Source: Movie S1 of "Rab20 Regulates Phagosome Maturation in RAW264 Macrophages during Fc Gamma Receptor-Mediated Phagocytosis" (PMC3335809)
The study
The authors film live RAW264 mouse macrophages taking up sheep erythrocytes coated with rabbit IgG (IgG-Es), a standard target for Fc gamma receptor-mediated phagocytosis. They follow fluorescent Rab20 alone or with other membrane-trafficking markers, and test a GDP-bound Rab20 mutant.

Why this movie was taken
It is the basic description of where Rab20 is during uptake. The cell expresses GFP fused to wild-type human Rab20; no mutant is used here. Two panels show the same field: phase contrast on the left, in which the cell and the unlabelled IgG-Es can be seen, and widefield GFP fluorescence on the right in greyscale (brighter means more GFP-Rab20). Images were taken every 10 s. The first and last frames show no clock or scale bar, and the total duration is not stated; the file contains many repeated frames, so file frame numbers do not convert directly to time.

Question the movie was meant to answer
Where is GFP-Rab20 in the cell before and during the uptake of IgG-Es, and does its distribution change over time?

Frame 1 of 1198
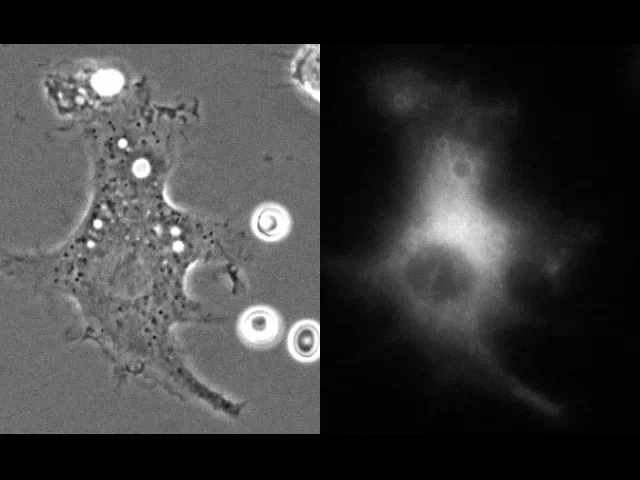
This RAW264 macrophage has not yet engulfed any of the IgG-coated erythrocytes beside it, so the frame gives the resting distribution of GFP-Rab20. Three targets lie free off one flank, the nearest close to the tip of a thin process. A very bright body at the opposite ruffling end could be a vacuole or another particle.

Normally, Fc gamma receptors bind the IgG, cluster and signal through Syk and PI3-kinase. Actin then pushes a membrane cup around the target, which seals into a phagosome. The phagosome matures by exchanging membrane with endosomes and lysosomes, steps directed by Rab GTPases, which bind membranes when GTP-loaded. The experiment asks whether and when Rab20 joins this sequence.

The cell is well spread, with dark, folded ruffles at its margins and phase-bright, fluid-filled vacuoles inside, probably macropinosomes. GFP-Rab20 already rims several of these, most clearly a large one between the nucleus and the ruffling end, so it can occupy vacuole membranes without an erythrocyte. Its strongest signal is a diffuse juxtanuclear mass, consistent with Golgi or recycling membranes, although the cell is thicker there and widefield blur adds to it. The nucleus excludes it, and the plasma membrane shows no obvious enrichment.

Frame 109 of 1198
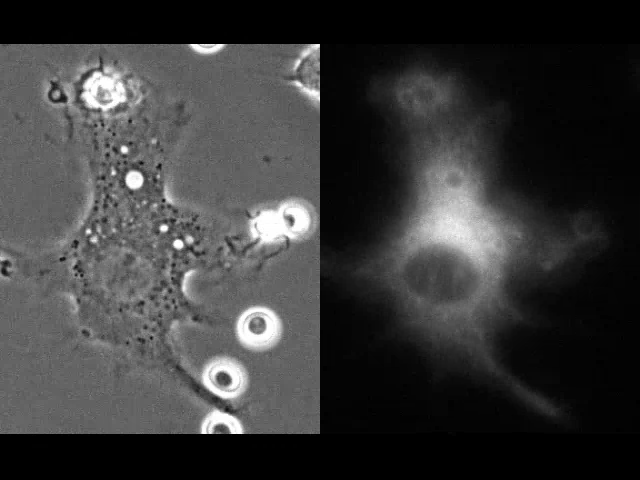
The macrophage has caught its first erythrocyte and is enveloping it. Its flank lamella reached the nearest target with a thin ruffle, then spread along both sides in folded sheets, which fits IgG-engaged Fc gamma receptors driving local actin assembly. The target stayed where it was caught, so the membrane came to it, and it has now lost its dark centre and turned uniformly bright, probably because it is being covered or squeezed. A second erythrocyte has lodged against it.

While the lamella only lay along this target, GFP-Rab20 made no clear rim; a faint ring appears now, as the target is being covered. The ring could mean early Rab20 recruitment or simply cytoplasm and folded membrane in the cup wall; whether the cup has sealed is not resolvable.

At the ruffling end, the bright body has become lumpy and shows a small dark centre, which favours a particle being wrapped over a simple vacuole. Part of the GFP signal around it belongs to small fluid-filled vacuoles, probably macropinosomes, that press against it with their own Rab20 rims. The juxtanuclear pool persists. Another erythrocyte rests against the tail process without a visible cup, so proximity alone has not triggered uptake there.

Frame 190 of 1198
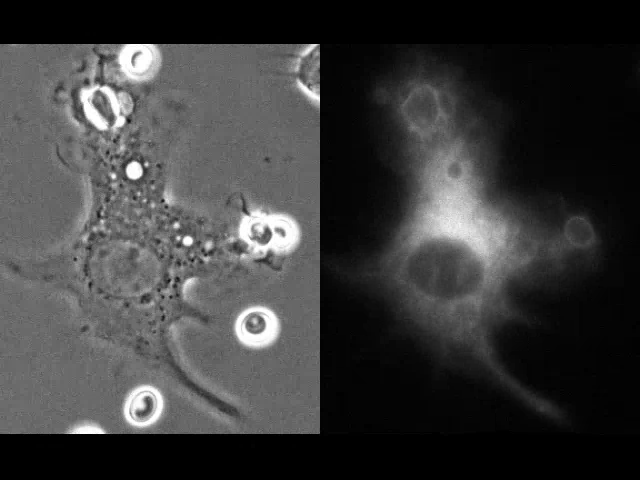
The macrophage now has GFP-Rab20 concentrated on the membrane around two particles. At the flank, the faint ring has become a thin, continuous outline fitting the first erythrocyte, while the second, still stuck to it, has none. The outline strengthened over about six images, roughly a minute at the stated 10 s spacing, and persists as nearby folded, GFP-positive membrane fades. This favours Rab20 recruitment to the cup or new phagosome over cytoplasm alone, though sealing remains unproven.

At the ruffling end, the wrapped body's dark centre has grown into a clear oval, so it is probably an erythrocyte that was attached at the start and has been enveloped during filming. The Rab20-rimmed vacuoles pressed against it lost their separate outlines, and one larger rim then enclosed both the dark erythrocyte and phase-bright fluid on either side. Macropinosomes have probably fused with the new phagosome, adding fluid and Rab20-bearing membrane, although overlap in depth could mimic this. In other macrophages, Rab20-positive endosomes fuse with and enlarge mycobacterial phagosomes (PMC5432432). A further small vacuole now abuts the rim, and another erythrocyte has arrived beside this end.

The juxtanuclear pool shows no obvious depletion, so any Rab20 supplied from there is a small fraction. The erythrocyte at the tail slipped across it and drifted away, so contact there never became firm binding.

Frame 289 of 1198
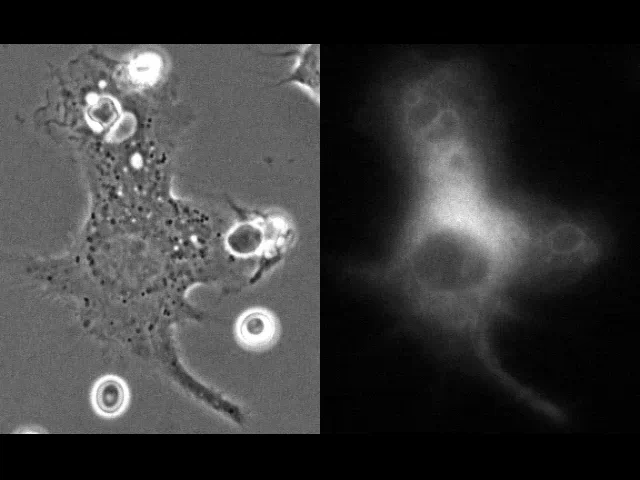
The macrophage is drawing its first flank erythrocyte inward while starting on two more. That erythrocyte has gone evenly dark inside a sharp phase-bright border and moved slightly toward the cell body, which fits a sealed phagosome, though closure is not directly shown. Its GFP-Rab20 rim has persisted throughout, so this is not a brief flash at the cup. The apparent late weakening of the rims coincides with a focus shift and cannot be read as Rab20 loss.

Its attached neighbour has now become lumpy and lost its dark centre, as the first did when enveloped, with folded membrane and faint GFP around it. The recent arrival at the ruffling end has changed similarly as ruffles spread around it.

There, the vacuole beside the older phagosome has swollen, perhaps by fusing with other macropinosomes, and is clearly Rab20-rimmed. Two separate rims remain, so it has docked or merely touches the phagosome without evident fusion.

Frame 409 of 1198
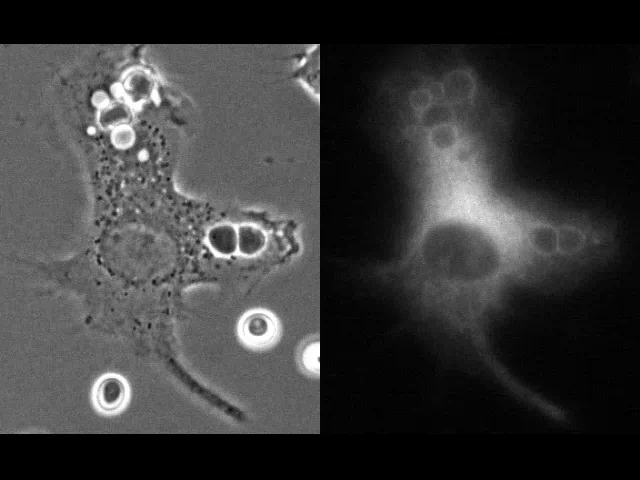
The macrophage has finished enveloping two more erythrocytes, and both now carry a GFP-Rab20 rim. At the flank, the second target changed from lumpy and bright to evenly dark inside a sharp border, as the first did. Its rim became clear during that change, although it had lacked one while merely attached. Rab20 recruitment therefore follows envelopment of each particle rather than contact. At the ruffling end, the newcomer's rim was distinct while phase contrast still showed it bright and lumpy, which suggests recruitment around cup closure or very soon after.

The flank pair has moved toward the nucleus, probably by motor-driven transport or cortical flow, while ruffles persist beyond it. A partition and two rims remain between the tightly pressed phagosomes, so they have not fused.

Small Rab20-rimmed vacuoles, probably macropinosomes, have enlarged around the end phagosomes. The larger one has rounded up but stays separate, so contact alone still does not show fusion. The juxtanuclear pool remains strong.

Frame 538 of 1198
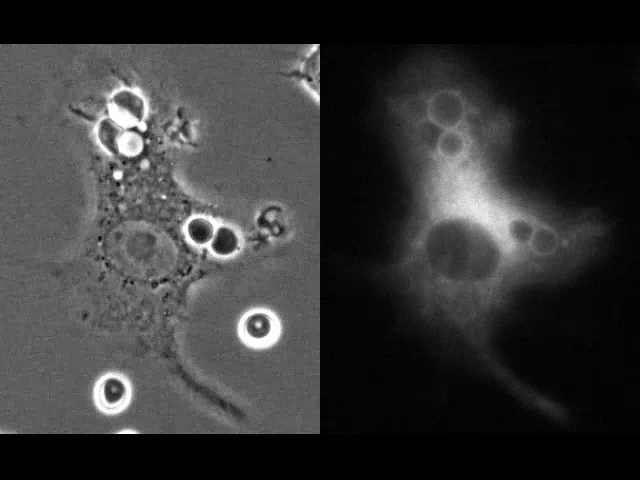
The macrophage is now remodelling its phagosomes, and at the ruffling end macropinosomes have very probably fused with one of them. Two small Rab20-rimmed vacuoles beside the newer phagosome disappeared as separate rings early in the interval. One did so through a dumbbell: its ring and the phagosome's touched, the wall between them vanished, and within about 20 s a single rounder GFP-Rab20 rim enclosed both the dark erythrocyte and a phase-bright space of added fluid. That continuous outline is hard to explain by overlap in depth. The larger vacuole keeps its own bright rim, so touching does not guarantee fusion.

The flank pair has moved steadily to the edge of the nucleus. The inner phagosome has shrunk by roughly a seventh in radius, perhaps through fluid and membrane loss, while the outer has kept its size. Rab20 still outlines the outer one; the inner rim is harder to separate from the juxtanuclear signal. A small GFP-Rab20 spot lying toward the lamella met the outer phagosome's edge, stayed there for several images, then stood slightly apart again. It may be a Rab20 vesicle docking, or membrane leaving the phagosome.

Beyond the pair, the flank lamella's ruffle has collapsed into a small curl, and no new target was caught; one erythrocyte drifted past the tail.

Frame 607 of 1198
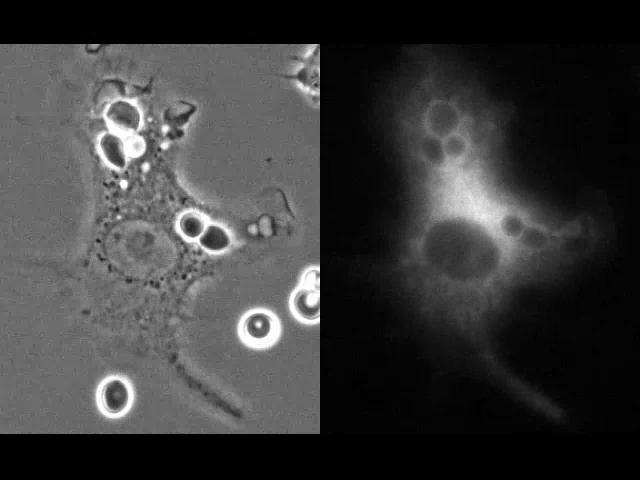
The macrophage is now shrinking its fluid-swollen compartments while its ruffles make new ones. In the newer end phagosome, the phase-bright space has mostly gone and the erythrocyte nearly fills a smaller GFP-Rab20 rim. The neighbouring vacuole has also shrunk and dimmed, yet keeps its own rim. This fits the export of ions and water that shrinks macropinosomes in other macrophages (PMC9203271), with excess membrane probably leaving in tubules too fine to see here.

At the flank, the curled ruffle rounded up and gave way to pale vacuoles with faint GFP outlines, probably nascent macropinosomes; a thin new sheet then spread beyond them. Small bright vesicles also appeared beneath the ruffle at the other end.

The flank pair crept further along the nucleus. The outer phagosome drew into a point toward the lamella, at the side where the Rab20 spot had lain. The spot became continuous with the rim there, and GFP-Rab20 then stretched from the point toward the new vacuoles as a faint strand. This looks like a membrane tubule or tether under tension; whether it brings membrane in or carries it out is not shown. The rest of the rim became weaker late, perhaps as Rab20 or membrane moved into the point, or through blur and the changed shape. The newly arrived erythrocytes remain untouched.

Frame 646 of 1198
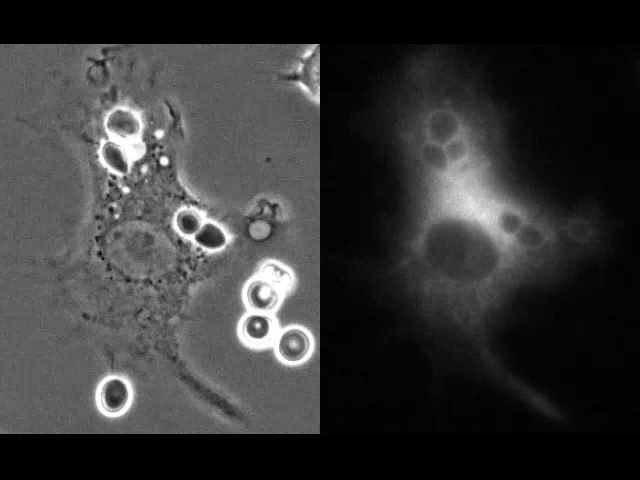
The macrophage is merging its newest flank vacuoles, supporting the idea that they are macropinosomes. The cluster of pale, fluid-filled vacuoles was replaced quite abruptly by one larger, round vacuole, which then stayed single. Homotypic fusion explains this best, since the separate outlines vanished as the single one appeared and a sphere is the relaxed shape for the pooled membrane. It carries a faint but complete GFP-Rab20 ring, so Rab20 occupies this young compartment although it holds no erythrocyte. The thin sheet beyond it curled and folded back against it.

The outer flank phagosome remains pointed and still carries a Rab20 rim, with extra signal gathered at the point. The rim is no stronger than at the previous look and weaker than before the point formed, so Rab20 has not left outright, but partial loss or redistribution is possible. At the ruffling end, both phagosomes and the neighbouring vacuole keep separate rims; the newer phagosome has shifted slightly inward, and the ruffle beside it has collapsed to a thin fold.

Drifting erythrocytes have clustered near the flank, but the cell has not visibly engaged them.

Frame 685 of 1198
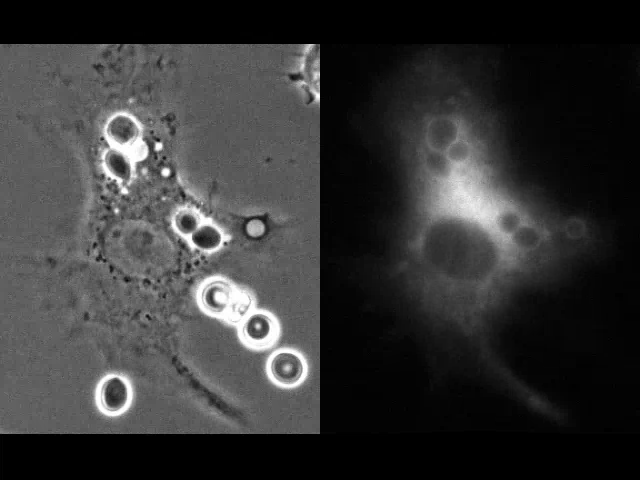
The macrophage is condensing its new flank macropinosome while Rab20 stays on it. The vacuole has shrunk slightly but remained single and round, and its faint GFP-Rab20 ring has become smaller and sharper. Loss of fluid, with the same Rab20 packed onto less membrane, could explain this; further recruitment or better focus could too. The curled ruffle beside it has collapsed progressively to a thin dark collar, and the folds at the other end have also broken down into small remnants, so local actin-driven ruffling is probably subsiding.

The older compartments changed little: both phagosome pairs and the end vacuole keep separate Rab20 rims, and the end phagosomes settled slightly inward.

The erythrocyte chain swung abruptly against the flank, its leading member now at the cell edge, without a visible cup or Rab20 rim. Its lumpy, bright member also lacks a rim, so lumpiness alone, which I used earlier as a sign of envelopment, is weak evidence.

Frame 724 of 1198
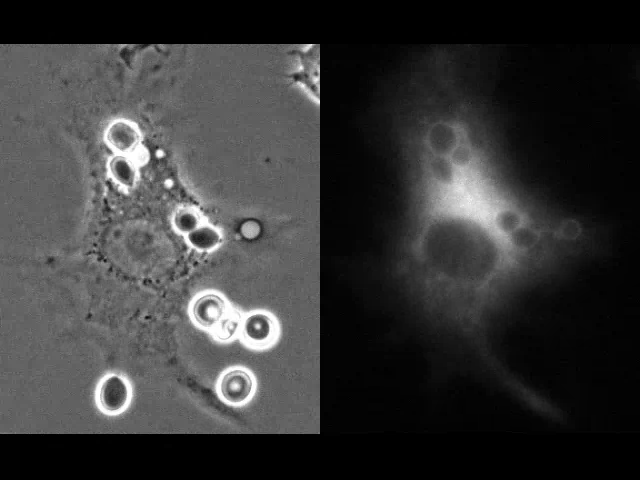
The macrophage is drawing its Rab20-coated compartments inward while restarting ruffling at the far end. The end phagosomes, their companion vacuole and two small bright vesicles nearby all shifted slightly toward the nucleus. Shared movement fits cortical flow or dynein transport. Fresh dark folds formed beyond them, so my view that ruffling was subsiding holds only at the flank, where the macropinosome has lost nearly all its collar.

That macropinosome keeps its size and GFP-Rab20 ring as it edges inward. A small pale vesicle at the outer flank phagosome's tip came away and moved outward until it touched the macropinosome. Faint GFP spots lie in this gap, so the vesicle may carry Rab20. It could be membrane budded from the phagosome or an independent vesicle, and no fusion is evident.

The chained erythrocytes pivoted and the loose one rolled to the tail, but none shows a cup or Rab20 rim. Established rims persist.

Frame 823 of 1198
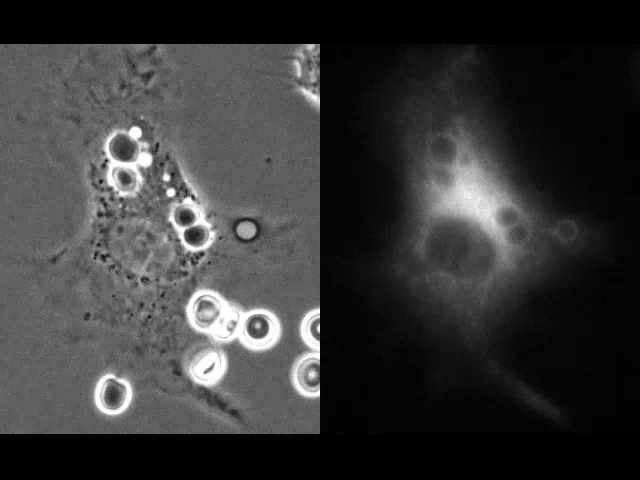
The macrophage is compacting its phagosomes and their neighbouring vacuole while GFP-Rab20 rims become harder to see at the ruffling end. The newer end phagosome has shrunk, its erythrocyte darker and filling it, and the companion vacuole has condensed to a small bright body whose Rab20 ring is no longer distinct. Continued fluid and membrane export would explain this. The end rims fade into the surrounding signal only late; Rab20 may be leaving, but smaller size, blur or bleaching could do the same.

A small bright vesicle emerged at the newer phagosome's outer edge midway and then stood out beside it. It could be budding membrane or a macropinosome arriving from the ruffle, which fanned into folds and broke up again.

At the flank, the outer phagosome lost its point and rounded up, so whatever pulled it has relaxed. The small vesicle touching the macropinosome vanished early, by fusion or by leaving focus. The macropinosome keeps its ring.

The tail erythrocyte tumbled on edge and moved inward, still without a Rab20 rim.

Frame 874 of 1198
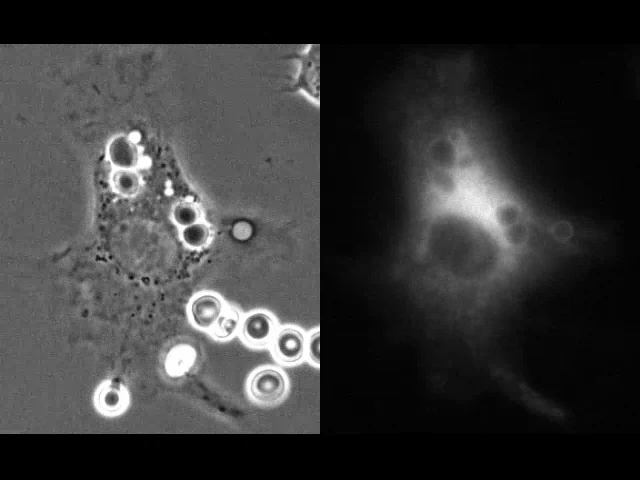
The macrophage is holding its Rab20-marked compartments while ruffling at the far end subsides again, the folds there breaking into faint remnants. Beside the end phagosomes, the condensed vacuole and the small vesicle at the newer phagosome's edge again show faint GFP-Rab20 outlines. The indistinct rims I noted last time were therefore probably at least partly focus or blur rather than Rab20 leaving.

The flank macropinosome shrinks slightly and edges inward inside a thin, complete ring, consistent with continued fluid loss. Small dark granules appear in the gap between it and the outer phagosome, possibly vesicles in transit. The two bright vesicles near the cell centre have come together but remain distinct.

The tail erythrocyte turned face-on, then became a bright oval and shifted toward the cell body as the process narrowed. It may be held by Fc gamma receptors, but no Rab20 rim shows engulfment. Small dark folds now touch another erythrocyte near the rear margin, perhaps early probing. The chain merely gained cells.

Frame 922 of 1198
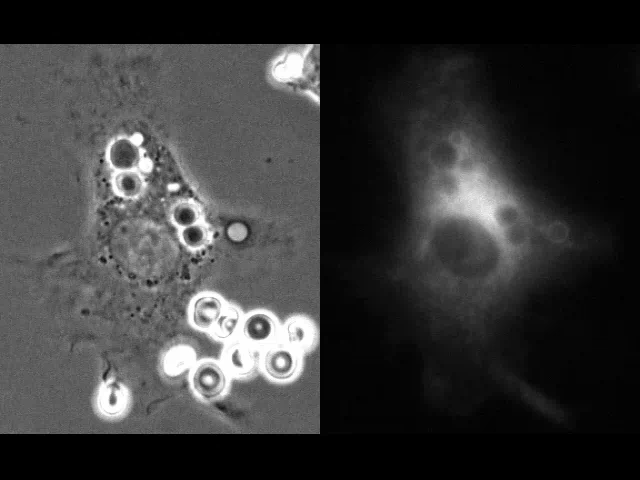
The macrophage is engaging the erythrocyte at its rear margin more firmly. The dark folds I called early probing lengthened into short prongs and then a single curved fold, while the erythrocyte changed from round to a teardrop pointing toward them. That fits receptor-anchored membrane pulling on the target, although tilting could contribute. It has no GFP-Rab20 rim, so Rab20 is not visibly recruited at this attachment stage.

The tail erythrocyte stays put as the chain swings in and packs around it, with a new thin fold nearby. No rim appears there either, so this crowding is mostly passive drift and mutual sticking.

Rab20 remains on the established compartments. The flank macropinosome continues inward within its ring, and the small vesicle beside the newer end phagosome gains a clearer one, perhaps through focus, since the phagosome rims stay soft. The two central vesicles briefly look like one body, then an elongated one turned sideways, so they may have rotated around each other rather than fused.

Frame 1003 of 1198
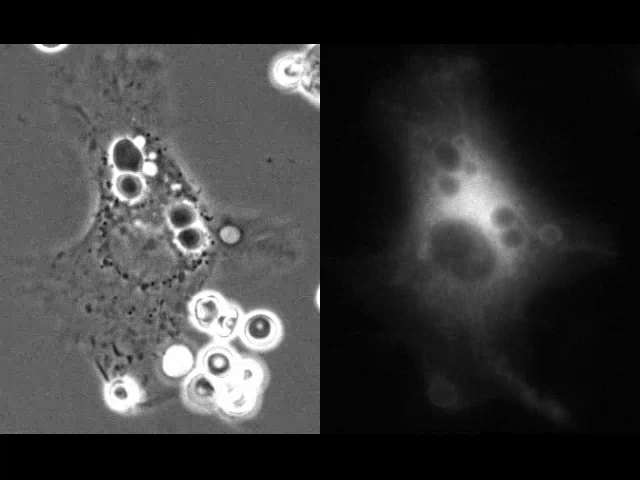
The macrophage has moved from attaching to its rear-margin erythrocyte to probably enveloping it. The single fold became several short dark folds pressed around the target, while the erythrocyte rounded up from a teardrop and shifted slightly toward the cell body. A faint GFP-Rab20 disc with a slightly brighter edge gradually appeared at the same place, where I had seen no rim before. This fits local actin-driven wrapping with early Rab20 arrival, but cytoplasm and folded membrane in the cup wall could give the same weak signal, and sealing is not shown. The tail erythrocyte and its rearranging neighbours, though closer to the cell body, still lack a visible rim.

The flank macropinosome continues slowly inward within a persistent Rab20 ring. The four phagosomes stand out as darker holes in GFP, with much nuclear detail lost in phase, so focus probably explains that change. The two central vesicles were resolved separately again midway, supporting rotation rather than fusion.

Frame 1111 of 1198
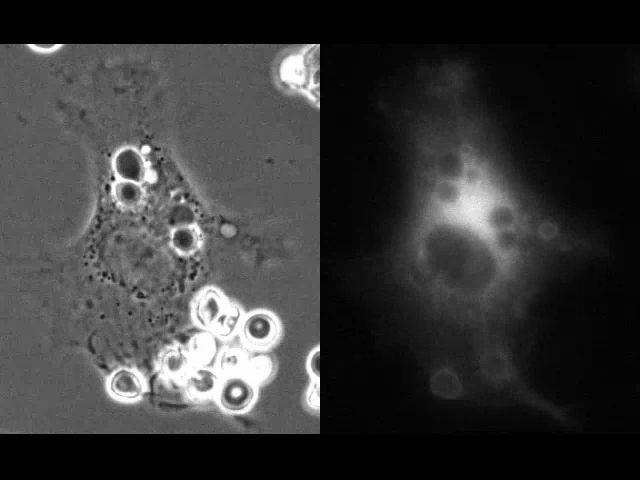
The macrophage has taken its rear-margin erythrocyte through envelopment and recruited Rab20 around it. The dark folds first multiplied into a broad fan behind the target and toward its tail neighbour, then thinned, as a burst of actin-driven ruffling would. Meanwhile the target went from bright with a small centre to mostly dark inside a sharp border, and the faint GFP-Rab20 disc strengthened gradually into a complete ring. That repeats the earlier flank sequence and makes cup-wall cytoplasm alone less likely, although sealing is still inferred.

The tail erythrocyte now seems to be following. It became lumpy early, dark folds spread beside it, and a faint GFP outline appeared there late, so it is no longer merely held. Its neighbours carry no distinct rim.

In the flank pair, the phagosome nearer the juxtanuclear pool lost its bright phase border over a few images, while its partner and the end phagosomes kept theirs and it remained a dark hole in GFP. A whole-field focus shift would not do this to one alone. Haemoglobin loss from a lysing erythrocyte could lower its refractive contrast, though a local depth change is possible.

The flank macropinosome shrinks by about a fifth in radius inside its Rab20 ring.

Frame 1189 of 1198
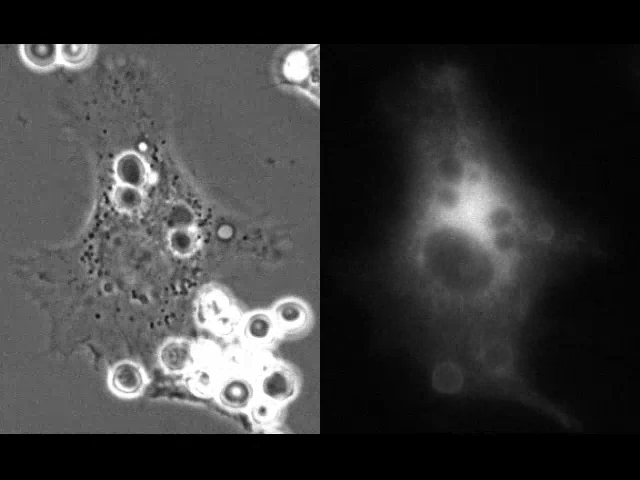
The macrophage is carrying its tail erythrocyte through the envelopment sequence already seen at the flank and rear margin. That target changed gradually from a lumpy, bright body to a rounded, evenly grey disc with a defined edge, and its faint GFP-Rab20 outline became a complete ring about midway, softening slightly at the end. The rear-margin erythrocyte has rounded up inside its persistent Rab20 ring, probably as cup tension relaxes, though sealing remains inferred for both. New arrivals merely join the cluster without rims.

Actin-driven ruffling has shifted: the thin straight fold beneath the cluster broadened late into a thick, ragged band of folds, perhaps probing more targets, while the opposite rear margin flattened and spread.

The inner flank phagosome has stayed low in contrast beside its bright-bordered partner, which favours a lasting change such as erythrocyte lysis, without proving it. The flank macropinosome's ring is fainter, and the older phagosomes appear mainly as dark holes with weak rims. The rear-margin ring in the same images is as distinct as any earlier one, so uniform bleaching does not explain this. The older compartments lie in thicker cytoplasm, however, where haze and local focus reduce contrast, so gradual Rab20 loss is plausible but unproven. The juxtanuclear pool remains strong.

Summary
The macrophage captures IgG-coated erythrocytes, probably through Fc gamma receptors, wraps them in actin-driven membrane and remodels the resulting phagosomes; receptors and actin were not labelled. The file holds 121 distinct images, each repeated about ten times, so at the stated 10 s spacing one file frame is close to 1 s and the movie spans about 20 min.

At frame 1, GFP-Rab20 was strongest in a juxtanuclear pool and rimmed some vacuoles. The flank lamella touched its first target by about 21 and covered it around 109–139; a faint ring at 101–109 was complete by about 169. A target attached at the ruffling end from the start was wrapped over the same period. By 409 two flank and two ruffling-end particles were rimmed. From 409 to 685 the flank pair moved to the nucleus and the end phagosomes shifted inward. Rab20-rimmed macropinosomes probably fused with the first end phagosome (119–149) and very probably with the second (about 417–447), which later shrank. Ruffles formed a Rab20-ringed flank macropinosome, single by 625, which condensed and crept inward. Between about 409 and 874, nearly 8 min, no new uptake was evident, although erythrocytes lay nearby. It resumed at the rear margin, which had a complete ring by 1111, and at the tail, ringed by about 1121–1150; sealing was inferred throughout.

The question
The movie answers in large part. Before uptake, GFP-Rab20 lies in the juxtanuclear pool and on vacuole rims, without obvious plasma membrane enrichment (frame 1). During uptake, it builds up around each of six particles only as they are covered, not while they are merely attached or lying along a lamella. Build-up took about a minute on the first flank target (101–169) and about two to three on the rear-margin target (about 960–1111). Rims persist for many minutes through inward movement and shrinkage, so recruitment is early and lasting. Distribution therefore changes locally, while the juxtanuclear pool stays strong. Whether recruitment precedes or follows closure is unresolved. Old rims weaken late: the newer end phagosome's fell to about half between roughly 700 and 1050. New rims formed meanwhile were as distinct as the first, which argues against uniform bleaching; haze in thicker cytoplasm or local focus still prevents concluding that Rab20 leaves.

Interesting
1. Rab20 marks fluid-filled and particle-filled compartments alike, and the two can fuse: a macropinosome and the newer end phagosome passed through a dumbbell to one rim (427–447). The flank macropinosome and other touching vacuoles stayed separate, so Rab20 is not sufficient for fusion. In other macrophages, Rab20-positive endosomes fuse with and enlarge mycobacterial phagosomes (PMC5432432). I am confident of the rings and fairly confident of this fusion. Test with fluorescent dextran, confocal imaging and Rab20 knockdown or the GDP-bound mutant.

2. A GFP-Rab20 spot met the outer flank phagosome (477–507), then joined its rim as the phagosome drew into a point (555–575), with a faint strand toward newly forming macropinosomes (585–605). It could deliver membrane or be a recycling tubule. The structure is clear, its direction of traffic is not. Photoactivated Rab20 on the phagosome, or fast confocal imaging, would decide.

3. The inner flank phagosome lost its bright phase border around 1021–1041 while its neighbours kept theirs. Its erythrocyte may have lysed first, implying that adjacent phagosomes mature independently. Confidence is low to moderate. Label erythrocyte cytoplasm and membrane differently, alongside pH and protease probes.

4. Uptake apparently paused from about 409 to 874, then resumed at another site. Limited receptors or membrane could cause this, but so could chance contact, weak opsonisation or the end of local ruffling. The pause is clear for this cell; its cause is speculative. Present targets at controlled times and sites by optical tweezers while imaging Fc receptors and actin.

